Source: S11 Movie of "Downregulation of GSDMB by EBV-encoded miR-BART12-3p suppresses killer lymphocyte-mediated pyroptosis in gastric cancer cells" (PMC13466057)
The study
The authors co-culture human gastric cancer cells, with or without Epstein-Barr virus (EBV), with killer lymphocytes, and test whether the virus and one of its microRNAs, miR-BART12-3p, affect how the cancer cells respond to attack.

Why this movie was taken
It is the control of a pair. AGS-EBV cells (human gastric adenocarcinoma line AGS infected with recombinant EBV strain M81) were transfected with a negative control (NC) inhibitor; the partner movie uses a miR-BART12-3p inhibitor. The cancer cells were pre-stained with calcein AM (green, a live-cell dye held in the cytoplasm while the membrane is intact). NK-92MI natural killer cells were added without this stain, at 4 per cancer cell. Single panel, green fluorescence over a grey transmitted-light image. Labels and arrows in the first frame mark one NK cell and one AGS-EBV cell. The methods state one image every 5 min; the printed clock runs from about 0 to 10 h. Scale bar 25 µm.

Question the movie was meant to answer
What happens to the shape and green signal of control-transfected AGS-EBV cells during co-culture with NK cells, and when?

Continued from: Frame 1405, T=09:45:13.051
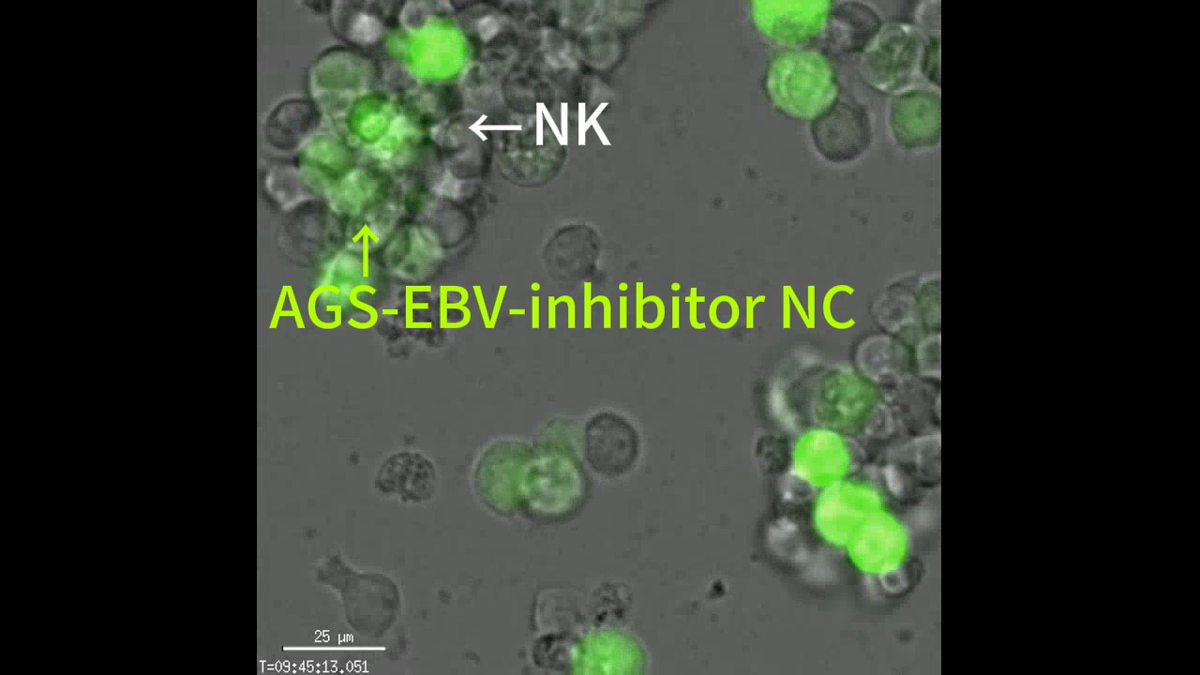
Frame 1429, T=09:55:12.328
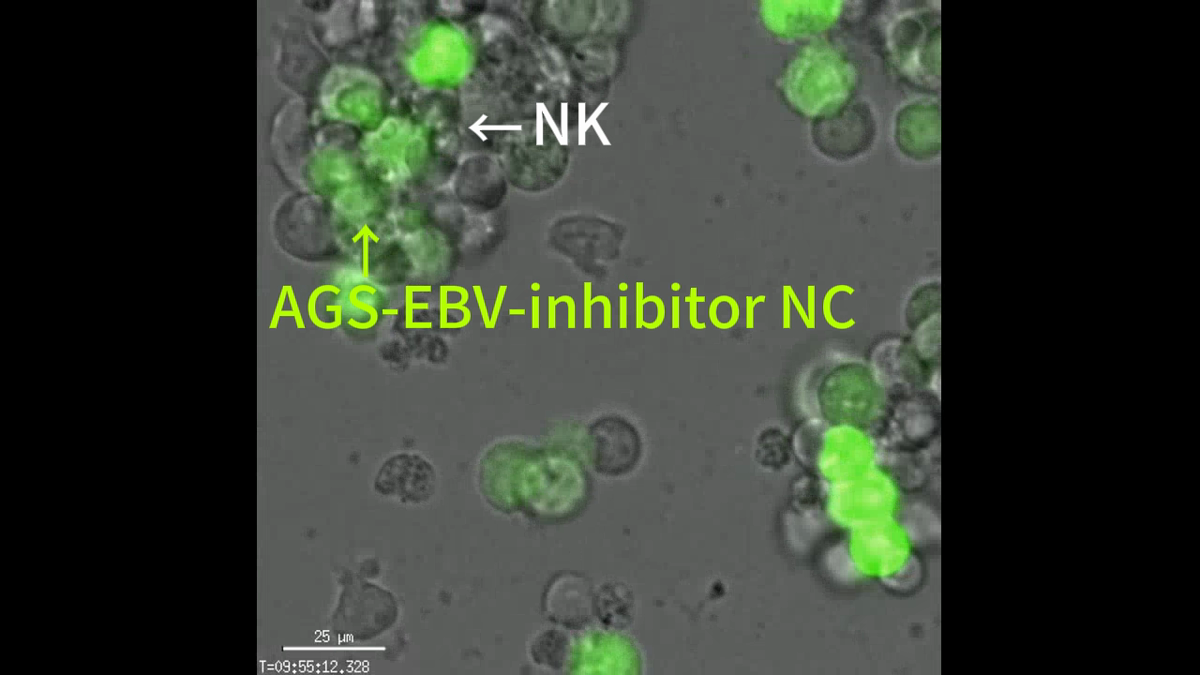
At almost 10 h, attack on the control AGS-EBV cells remains uneven: some are breaking up slowly while others keep their membranes sealed. In the main aggregate, the dying body stays knobbly and mottled, with calcein around clear pockets, fitting drawn-out apoptotic blebbing without full rupture. The brightest target above it loses its side lobe and looks round by 9 h 55 min, further weakening the case for blebbing there.

In the upper group, a target still nearly smooth at 9 h 50 min gains a ragged, finely knobbly edge beside an unstained cell. This could be early blebbing after granule delivery, but one frame cannot exclude a reversible change like the earlier bulge.

The three brightest targets align into a chain and keep their dye while unstained neighbours spread and round up. The lone unstained cell turns from round to angular, probably by NK crawling. The free group's smaller target remains pale and blurred but stained, so lysis is unproven.

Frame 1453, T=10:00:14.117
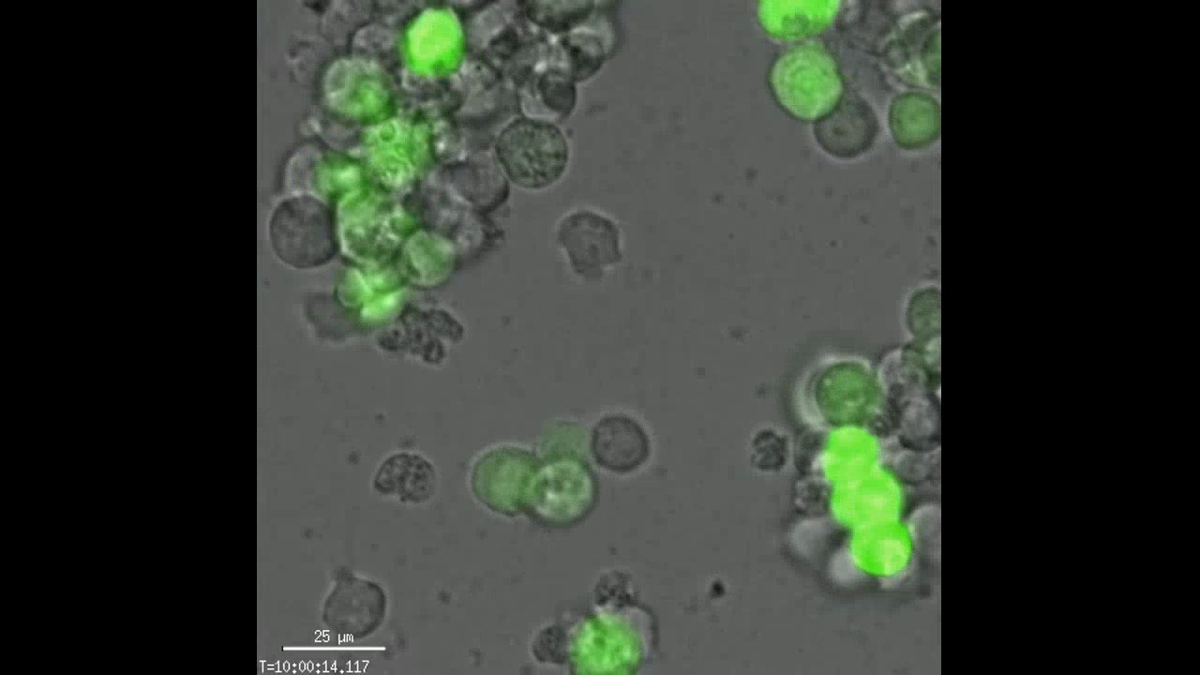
By 10 h, the control AGS-EBV cells have met attack with mixed outcomes: a few have blebbed or broken up, some are swollen with vacuoles, and many still hold calcein. In the main aggregate, the dying knobbly body keeps its calcein-free pockets. Just below it, a coarse, vacuolated body with a stained rim comes into clearer view, probably another damaged target, although cells have shifted over one another. The smooth, unstained sphere at the aggregate's flank has kept its round outline. With the label gone, bright calcein-positive lobes show at the aggregate's lower edge beside a fragmented, unstained corpse; they may be whole cells or sealed fragments.

The upper-group target's ragged edge is smooth again, so it was a reversible change or focus, not the start of breakup. An unstained cell now lies against the isolated target's flank, and that target looks more mottled, perhaps early stress, but it has not ruptured. The chained bright targets and the free group keep their dye.

Only the partner movie can show whether miR-BART12-3p shapes this uneven survival; a targets-only control is needed to separate NK killing from spontaneous death.

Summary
NK-92MI cells crawl, change shape and adhere to control AGS-EBV cells. NK cells are known to kill by releasing perforin and granzymes at synapses; calcein shows whether a target's membrane still holds. From 0 to 4 h 30 min, unstained, probably NK, cells contacted targets and gathered them into aggregates, yet most targets kept smooth outlines and dye; one bright cell roughened at 3 h to 3 h 10 min and recovered. In the main aggregate, a bleb grew from 4 h 50 to 5 h 25 min, and by 6 h 05 min a bright target was knobbly. That mass lost its shape by 7 h 05 min and loosened into rounded, stained bodies by 8 h, some probably sealed apoptotic fragments. A second target there, smooth until 8 h 35 min, was a shrunken, knobbly body by 9 h. Two dim targets swelled with vacuoles, one from about 13 to 20 µm by 7 h 05 min, without net loss of calcein. Targets elsewhere stayed sealed; the brightest withstood squeezing and formed an intact chain by 10 h. Killing was therefore sparse and uneven, although crowding hides individual synapses.

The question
Partly answered. Many control AGS-EBV cells stay round and calcein-positive to 10 h (bright chain, free group: 3 h 45 min, 7 h 05 min, 10 h). In the main aggregate, marked at the start, smooth targets give way to blebbing from about 5 to 6 h, then to lobed, patchy bodies that still hold much dye (7 h 05 min, 9 h 10 min, 10 h); another target breaks up at 8 h 40 to 9 h 20 min. No target was clearly seen to empty of calcein. In the partner inhibitor movie, stained signal fades across the whole field, to about 5% of its start by some 6 h, with faint, smooth balloons around targets by 3 h 25 min. That contrast fits more membrane failure without the microRNA, but bleaching and imaging differences in a single field could add to it. The marked cell cannot be followed individually because neighbours overlap it and the label moves. Without targets-only cultures and replicate fields, neither NK dependence nor an effect of miR-BART12-3p is shown.

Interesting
1. Damage takes two forms: blebbing and breakup with calcein retained, and slow swelling with vacuoles that dilutes the dye without releasing it. Granzyme-driven apoptosis could explain the first; stress vacuolation, or few and repaired pores, the second. Granzyme A from NK-92 cells is known to make exon-6-containing gasdermin B isoforms lytic (PMC10154425), so full lysis is a further possible outcome that I did not see here. I am fairly confident of the shapes, not the mechanisms. Propidium iodide, a caspase-3 reporter and perforin or caspase inhibitors would test this.

2. Contacts often end without lysis, and squeezed bright targets recover their round shape, while one target died only after hours of contact. Synapses may fail, or targets may repair their membranes until damage adds up, as tumour cells do under T-cell attack (PMC8410835). I am confident that targets survive contact, not why. Imaging labelled NK cells with LAMP-1 degranulation and target calcium reporters would separate these, and dye-loading controls would test whether brightness tracks resistance.

3. Calcein surrounds clear, round spaces in some targets (upper group from about 3 h 20 min; free group from about 5 h, large by 7 h 10 min). In both, the spaces appeared before the clearest later contacts with unstained cells, which favours stress vacuoles over engulfed cells or a direct hit. My confidence is low. Confocal stacks with labelled NK cells, membrane dye and LAMP1 would distinguish them; targets-only cultures would show whether NK cells are needed.

